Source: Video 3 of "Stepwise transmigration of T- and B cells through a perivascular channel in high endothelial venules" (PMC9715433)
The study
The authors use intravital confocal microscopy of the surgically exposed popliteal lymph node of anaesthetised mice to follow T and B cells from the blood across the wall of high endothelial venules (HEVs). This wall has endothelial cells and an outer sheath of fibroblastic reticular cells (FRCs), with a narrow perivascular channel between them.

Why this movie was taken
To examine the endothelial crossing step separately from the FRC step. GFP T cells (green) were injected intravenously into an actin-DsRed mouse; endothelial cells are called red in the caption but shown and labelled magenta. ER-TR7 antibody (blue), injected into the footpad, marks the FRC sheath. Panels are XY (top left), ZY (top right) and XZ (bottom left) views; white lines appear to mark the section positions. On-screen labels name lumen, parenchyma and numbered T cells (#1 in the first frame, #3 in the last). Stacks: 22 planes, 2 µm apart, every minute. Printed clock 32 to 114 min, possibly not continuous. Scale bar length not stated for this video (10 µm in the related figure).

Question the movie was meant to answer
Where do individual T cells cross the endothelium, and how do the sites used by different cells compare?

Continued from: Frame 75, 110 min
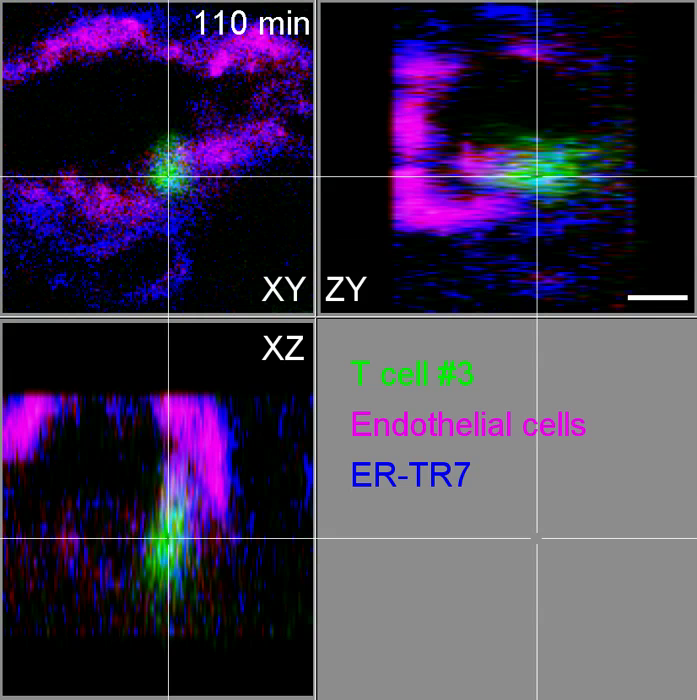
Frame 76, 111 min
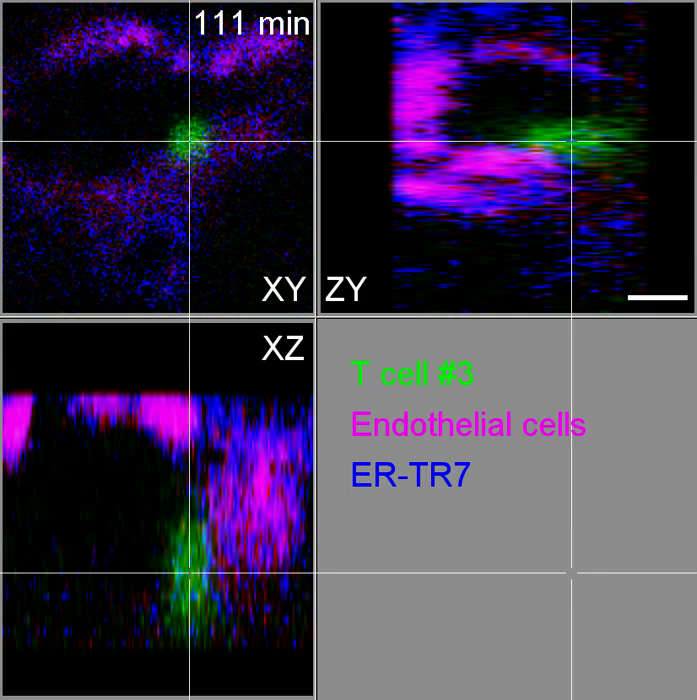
T cell #3 keeps crawling deeper, but it now looks closer to the blood than to the parenchyma, so it has not left the venule wall. In one minute it has moved several micrometres along the vessel and deeper, more than the stack shifted, and stays elongated along the wall, which fits active crawling.

Its shallow end now lies on the lumen-facing side of DsRed-bright endothelium in ZY, and in XZ the DsRed and ER-TR7 wall is outside it. Because that endothelium is still visible at the same depth, signal loss alone does not easily explain the position. ER-TR7 overlap has shrunk to patches, but toward the lumen, so this is not evidence of passing the FRCs.

#3 may have slipped back toward the lumen, or may be crawling under endothelium too thin or dim to see. The complete crossing inferred at 108 min is now less secure, and with it the third use of the site.

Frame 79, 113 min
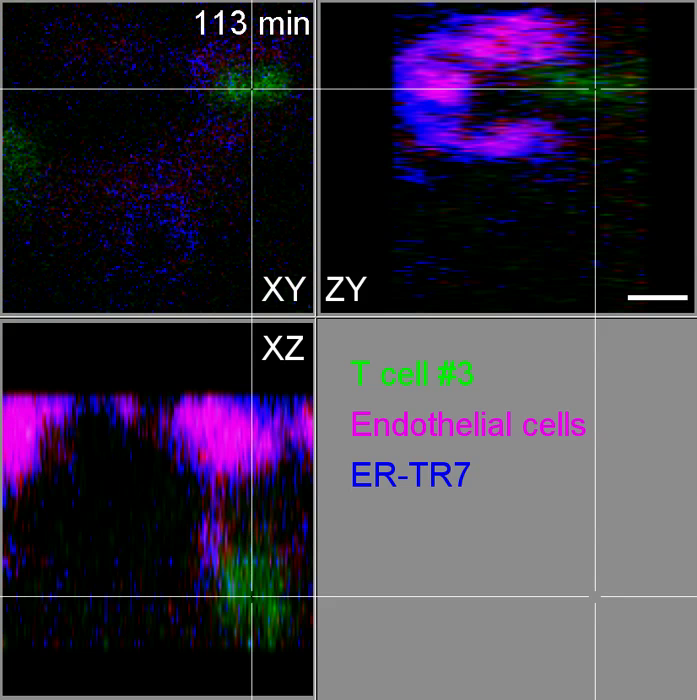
T cell #3 now appears to lie outside the main lumen's wall, so a return to the blood, raised at 111 min, looks less likely. At 112 min its fainter GFP reaches the lower end of that wall. By 113 min a thin strip of DsRed and ER-TR7 separates the cell from the main lumen in XZ. Its body has broadened and stretched sideways in XY, with only speckled marker overlap, which fits active crawling away from the strip, though part of its displacement is tissue shift.

This could be the start of passage through the FRC sheath, about five minutes after the apparent endothelial crossing, and again deeper than the entry site. Exit is not secure, however: in ZY, #3 still lies at the deep opening between two wall limbs, so it could be in the channel or a neighbouring lumen segment, and both markers are weak there.

The third use of the site is therefore better supported, but not proven. A separate GFP cell now appears well away from #3, perhaps only revealed by the deeper section.

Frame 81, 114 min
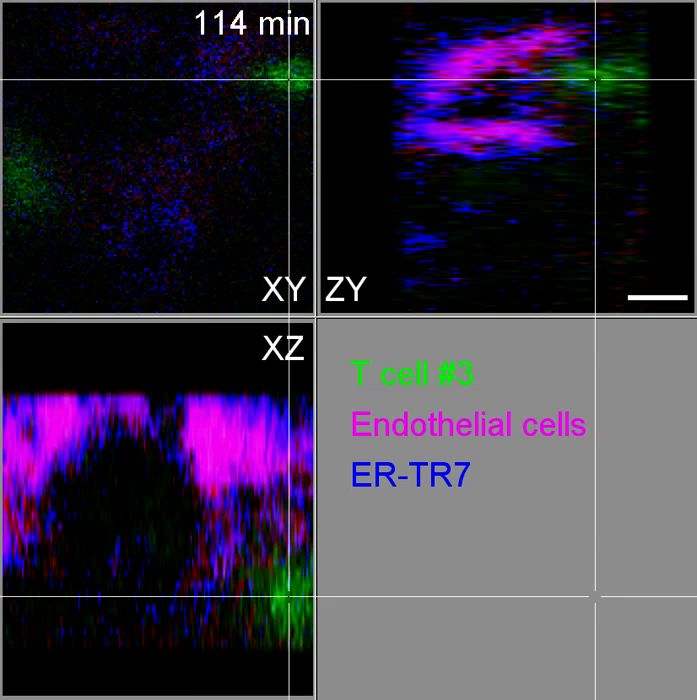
T cell #3 keeps crawling away from the main lumen and is now probably in the parenchyma, which weakens the idea that it returned to the blood. In one minute it advanced about 6 µm, clearly farther than the tissue shifted. It also drew into a brighter, more compact body, nearly free of DsRed and ER-TR7. In XZ, a broader band of both markers now lies between it and the lumen. Its shallow end still meets the deep tip of the wall in ZY, however, and marker signal there is weak, so passage through the FRC sheath remains an inference.

Together, the three entries fit a durable, permissive endothelial patch: each cell stopped in the same recess and crossed within about two minutes at marked points roughly 2–3 µm apart. Their routes then parted. #1 went one way along the vessel, while #2 and #3 went the other, ending about 40 µm from #1's last position. Endothelial and FRC crossing points therefore seem separate, and sharing the first did not fix the second. Other GFP cells lay in the wall about 20 µm away and may have entered there, so the patch is probably not the only door. Three selected cells cannot reveal what makes it permissive, or how common such sites are.

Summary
High endothelial venules admit T cells from blood through two layers: endothelium, then the FRC sheath. From other work, selectins, CCR7 and LFA-1 support capture, arrest and crossing. Here T cell #1 appeared on the luminal face at 33 min, crawled about 4 µm into a recess by 34 min, stretched into the DsRed-bright wall at 35 min and lay mostly beneath it by 36–38 min. It then crawled deeper along the vessel and probably passed the ER-TR7-marked sheath by 42 min. Cell #2 arrested in the same recess at 67 min, spanned the wall at 68 min, crawled along it at 70 min and probably left by 72 min. Cell #3 arrested there at 105 min, stretched between two endothelial masses at 106 min and lay beneath endothelium by 108 min. It then moved deeper; its position was ambiguous at 110–111 min, but by 114 min it was probably in parenchyma. Between entries, the endothelium showed no lasting hole, so the barrier probably closes around and behind each cell.

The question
The three followed T cells used essentially one site on the parenchymal-side endothelium, which the authors mark each time as a "hot spot". With the wall markers aligned, their arrest points (34, 67 and 105 min) lie within about 2 µm in the section plane, and their marked crossings (35, 68 and 106 min) within about 3 µm, against a T-cell width of about 8 µm. The site thus stayed usable for about 70 minutes. In depth the match is looser because of axial blur, and #3's ambiguous position at 110–111 min weakens the third crossing slightly. A route between endothelial cells cannot be separated from one through a cell. The hot spot is probably not the only door: other GFP cells lay in the wall about 20 µm away at 32–33 and 66–68 min and may have entered there. Three selected cells cannot show how common shared sites are.

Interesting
1. A shared way in did not give a shared way out. All three cells moved deeper before apparently leaving, but #1 went one way along the vessel (40–42 min) and #2 and #3 the other (70–72, 111–114 min), about 40 µm from #1's last position. FRC exits may be sparse and offset from entry sites, or gradients may guide the cells. I am fairly sure of the directions, less of the exits, because deep signal is weak. Brighter FRC labelling, deeper imaging and many registered tracks would test this.

2. A T cell already lay at the outer endothelial edge beside the site at 32 min, close to where #3 sat at 108 min, and #1 pressed against it at 36–38 min. It may have used the site earlier, or helped attract #1. Confidence is low, since its entry was not seen. Earlier imaging, and entry rates with and without a neighbouring cell, would help.

3. The recess could be an endothelial junction with enriched adhesion molecules or chemokine, or merely shelter from flow. In other work, lymphocytes follow each other through HEV "exit ramps" (PMC8487881) and about 90% of naive lymphocytes cross at junctions (PMC6581778), which favours a junction, but none is labelled here, so confidence is low. VE-cadherin, ICAM-1 and CCL21 labelling during live crossing, with flow mapping, could distinguish these.

